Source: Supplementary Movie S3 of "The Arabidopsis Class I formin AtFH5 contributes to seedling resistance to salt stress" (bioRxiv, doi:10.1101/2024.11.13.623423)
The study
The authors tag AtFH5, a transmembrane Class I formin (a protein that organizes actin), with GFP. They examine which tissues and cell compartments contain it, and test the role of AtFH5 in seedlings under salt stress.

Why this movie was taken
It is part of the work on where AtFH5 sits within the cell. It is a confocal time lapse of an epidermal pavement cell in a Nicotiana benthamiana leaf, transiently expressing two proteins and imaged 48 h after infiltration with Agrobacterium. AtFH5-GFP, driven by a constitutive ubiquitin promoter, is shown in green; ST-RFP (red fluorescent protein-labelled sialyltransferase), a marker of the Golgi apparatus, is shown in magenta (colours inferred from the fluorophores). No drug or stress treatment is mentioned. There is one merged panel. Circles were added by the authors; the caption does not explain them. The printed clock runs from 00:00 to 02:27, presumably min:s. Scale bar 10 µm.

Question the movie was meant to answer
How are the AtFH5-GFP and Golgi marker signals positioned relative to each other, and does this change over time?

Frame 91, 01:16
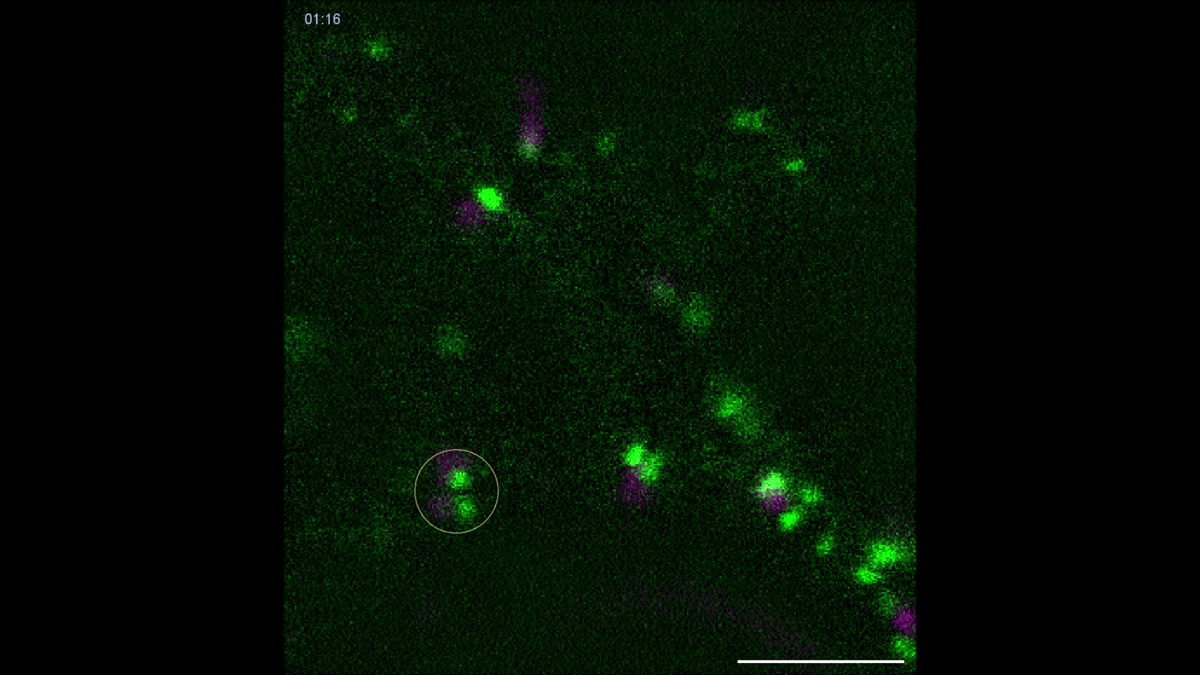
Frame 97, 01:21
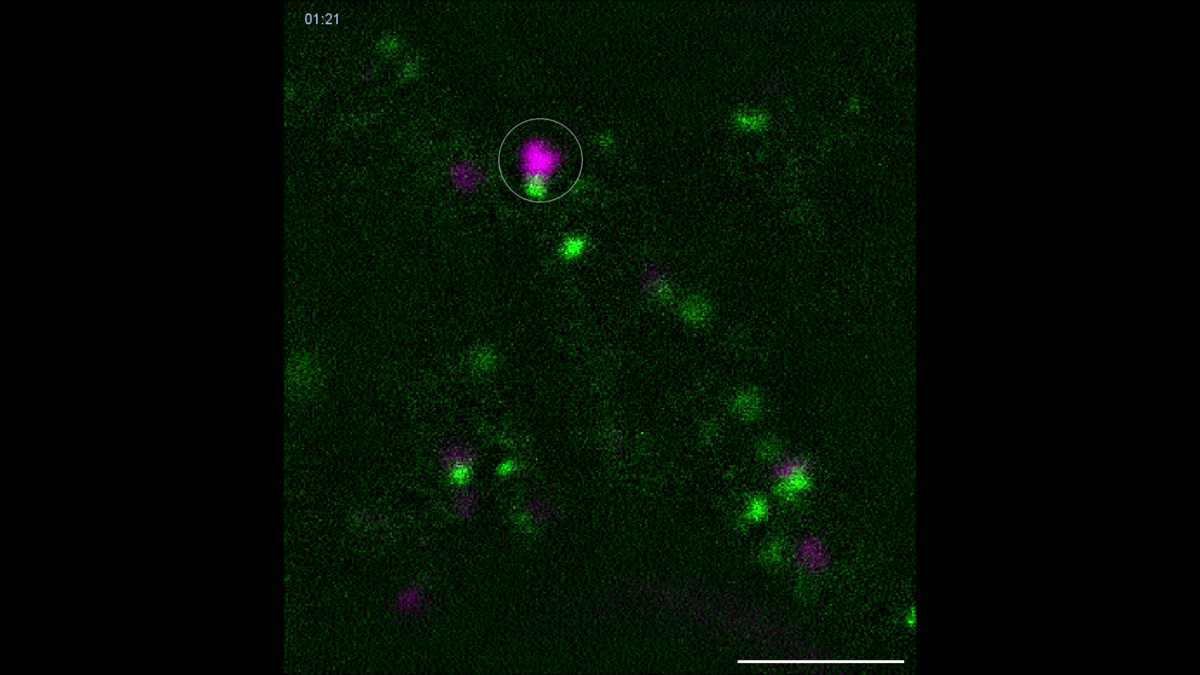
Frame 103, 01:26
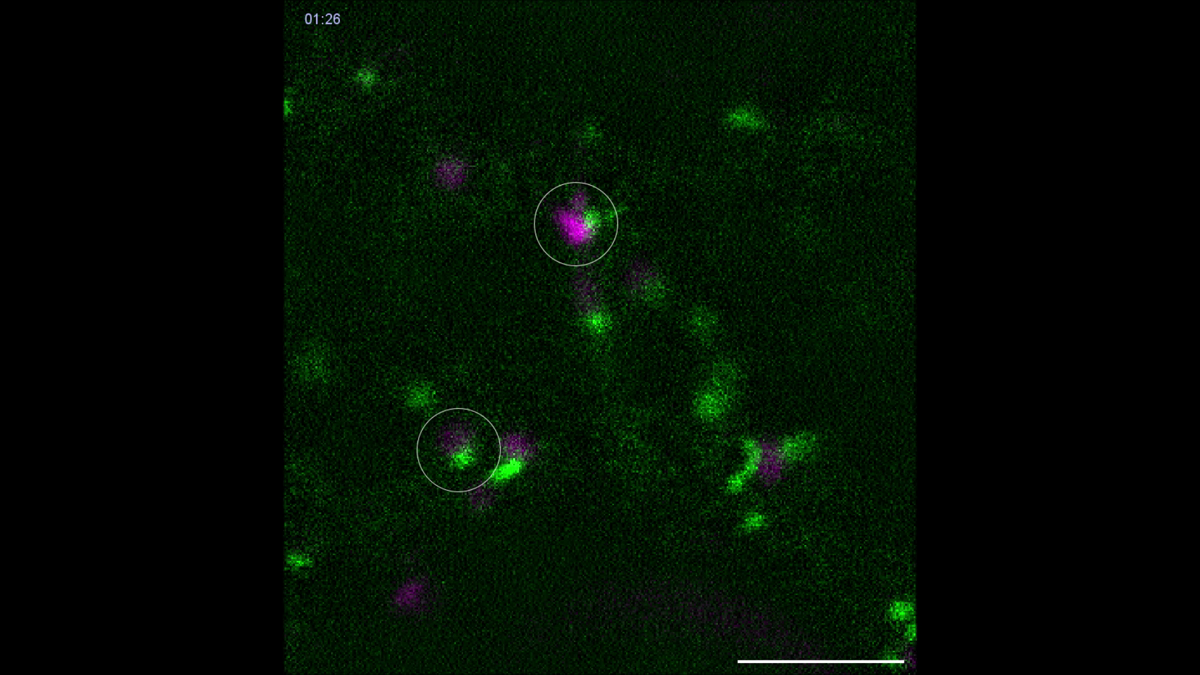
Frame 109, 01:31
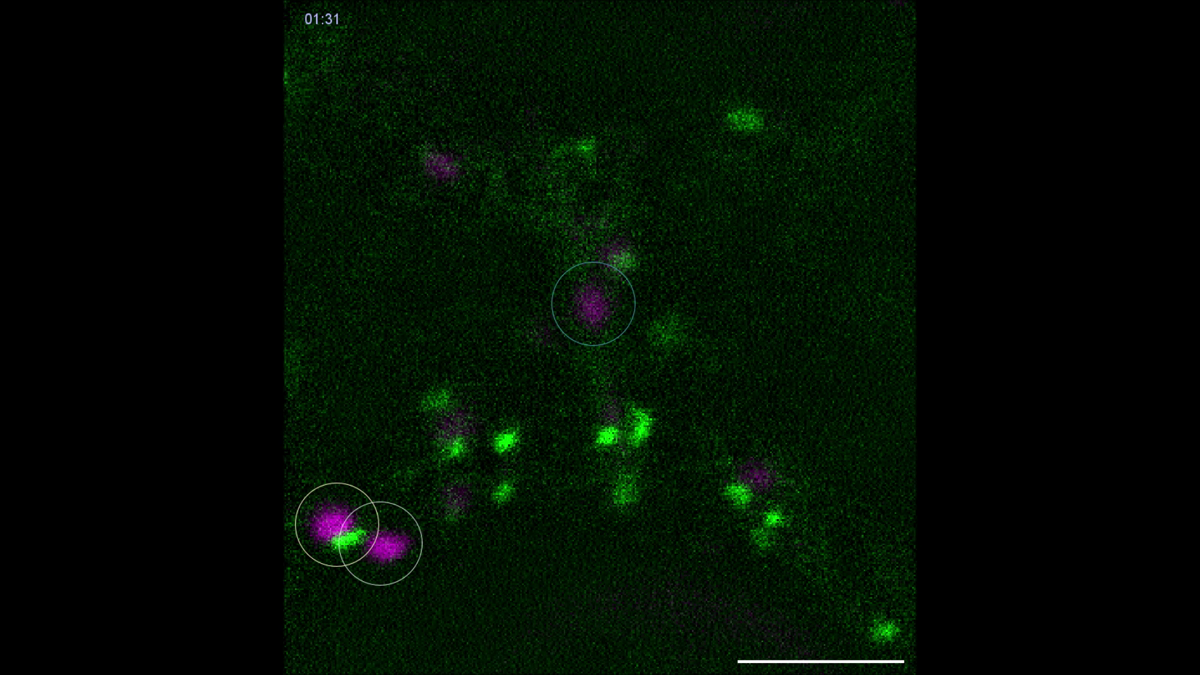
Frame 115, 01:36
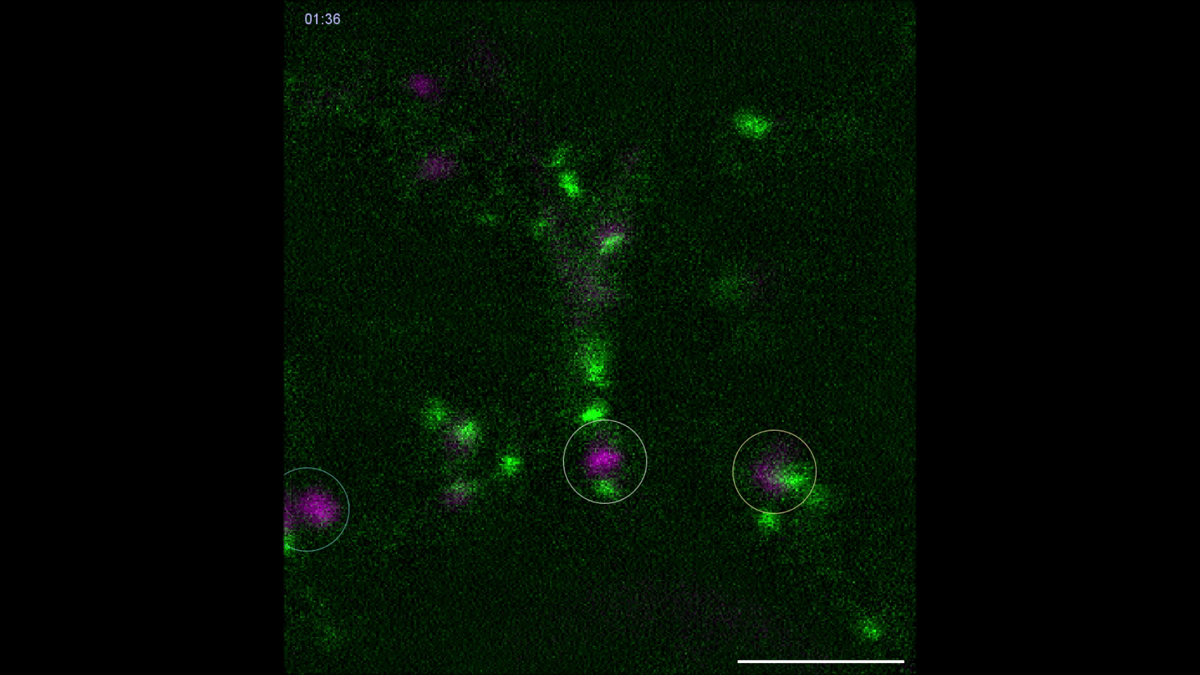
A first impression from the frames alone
One lane is reused for nearly a minute and carries diffuse AtFH5 as well as puncta. Seen: the long AtFH5 streak at 01:10, the trail below the bright Golgi at 01:26, the file at 01:36, the faint trail at 01:41, the dense file at 01:46 and the band about 13 µm long at 01:56-02:01 all lie along almost the same line. Earlier notes treated them as separate brief gatherings. The band is stronger for AtFH5 than for ST-RFP, although diffuse ST-RFP is present at 01:36. Inference: one persistent transvacuolar or cytoplasmic strand probably lies close to the focal plane and carries successive traffic. The diffuse AtFH5 could be ER, strand membrane, unresolved vesicles or out-of-focus puncta. Because bleaching has weakened ST-RFP, the AtFH5 excess does not by itself show enrichment.

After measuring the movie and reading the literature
A swaying cytoplasmic strand carries the formin's traffic
In one leaf cell, a faint band holding both the formin and a Golgi marker appears after about 70 seconds, sways sideways by about 4 micrometres and fades a minute later, most likely an ordinary moving strand of cytoplasm.

What would decide the matter is missing: this is one cell in one optical plane, with no z-stack and no actin, ER, tonoplast or free-cytosol marker. The pattern can be checked; its cause is inferred.

Plant epidermal cells keep their cytoplasm in a thin layer and in strands crossing or folding into the vacuole. Golgi bodies and endosomes run along these strands, and the strands move. The first reader proposed that one strand explains several green alignments in this AtFH5-GFP and Golgi-marker movie.

The band is real. The file holds 30 images at 5 s. With puncta masked and the ridge tracked within 3 µm, it exceeds random lines elsewhere in 11 of 13 images at 70-130 s, against 1 of 14 before; no random line passes in more than 4 of 13. It fails at 75 and 130 s, and in a stricter null also at 125 s.

It is not one fixed line. It moves from +1.8 µm at 85 s to -2.5 µm at 105 s and back, while a stationary spot shifts by at most 0.4 µm in x. Another band lies 5-6 µm away at 145 s. The 70 s streak falls about 1 µm from the later axis, but is a single image.

Reuse by puncta is weaker than it looks: 43 puncta fall on the line, just above the 95th percentile of 38, and occupancy in 12 of 13 images is within chance.

The band is not special to AtFH5. Its green-to-red ratio lies below that of other diffuse cytoplasm in 7 of 13 images, within its range in 5, and above in 1, at 100 s beside a very bright Golgi body. At 120 s the band is continuous for about 10 µm, so a few blurred puncta do not suffice; many unresolved vesicles would.

Median projections show the band as a branch of a two-colour network whose layout changes between the first and second half. The best reading, by inference, is a moving cytoplasmic strand in the focal plane, with successive strands a serious alternative. Movie S5 shows a stable diffuse band in 5 of 5 times sampled, mostly in ARA6, but no appearance and fading.

The paper reports AtFH5 bodies travelling beside Golgi. Figure S3 includes the streak unremarked and ends at 90 s; Figures 4 and 5 show root caps. Transient, mobile strands and organelle streaming in this tissue are known. What is left is one ordinary example, useful as a caution about reading trails here as AtFH5 structures.

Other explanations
1. Two or more strands passing in turn through nearly the same place: about 20%. For: weak at 75 s, offset swing of 4.3 µm, a new band 5-6 µm away at 145 s. Against: stepwise drift through 85-120 s with the ridge above null in 8 of 8 images.
2. Only blurred puncta, no diffuse pool: about 10%. For: files of puncta make up much of the signal at 95 and 105 s; out-of-focus blobs exist. Against: at 120 s the band is continuous for about 10 µm (1 µm bins CV 0.36; 0.59-0.92 at the other 8 times), and at 115-120 s its fine grain matches background. But at 115 s the CV is 0.79, inflated by one punctum at the top of the sampled line. Many small unresolved vesicles are not excluded.
3. AtFH5-specific structure such as a formin-coated cable: about 3%. Against: ST-RFP in the same band and no consistent green excess. For: 1 of 13 images. The 70 s streak is a single image, perhaps a fast body smeared during the scan (untested).
4. Whole-field drift or display rescaling: under 2%. Fixed spot within 0.4 µm in x; flanking green 22-25 throughout 70-135 s. Local focus change belongs to the main explanation. Weak green bleed-through into red cannot be excluded, but the ratio varies widely (1.5-5.8), so it is not the whole red signal.

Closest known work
Nearest: PMC4411111 (passages opened): transvacuolar strands and sheets are transient and highly mobile, formed through actomyosin. Same behaviour as inferred here; Arabidopsis vacuole label, no formin.
PMC4591342 (passages opened): Golgi and vesicles stream in N. benthamiana leaf cells at mean 0.6-1.5 µm/s, driven by myosin XI. Same tissue and traffic; no AtFH5, no single lane.
PMC13680970 (passages opened): organelle runs along actin in N. benthamiana and their mutual effects; no formin.
PMC1190192 (passages opened): transvacuolar strands and tonoplast sheets in tobacco suspension cells; same geometry, other cells.
PMC11194305 (passages opened): review of class I formins on endomembranes; AtFH4 at ER, AtFH1 at tonoplast, AtFH5 on exocytotic vesicles.
PMC12583038 (passages opened): AtFH1 transiently at the tonoplast; loss-of-function affects streaming-related tonoplast motility. Different formin and tissue.
Left as new: only that dim diffuse AtFH5-GFP, with ST-RFP, is visible in one such strand in one overexpressing cell.

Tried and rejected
Fixed-line measurement: no excess at 85 s (0.3) and 105 s (-1.1) because the band had moved; tracking added. Absolute-threshold masking removed part of the band (0.43 at 115 s); compact-spot masking used. An untracked colour test gave a higher green/red ratio in the band in 3 of 8 images (100, 105, 110 s) and lower or equal in 5; the tracked version over 13 images replaces it, and only 100 s stays above. Registration on the magenta arc failed as a drift test (apparent shifts of 4.6 to -106 px as the arc fades); the stationary green spot was used. The puncta-occupancy count does not exceed chance. A fixed track is rejected. Speeds were not measured: bodies cannot be followed reliably at 5 s.

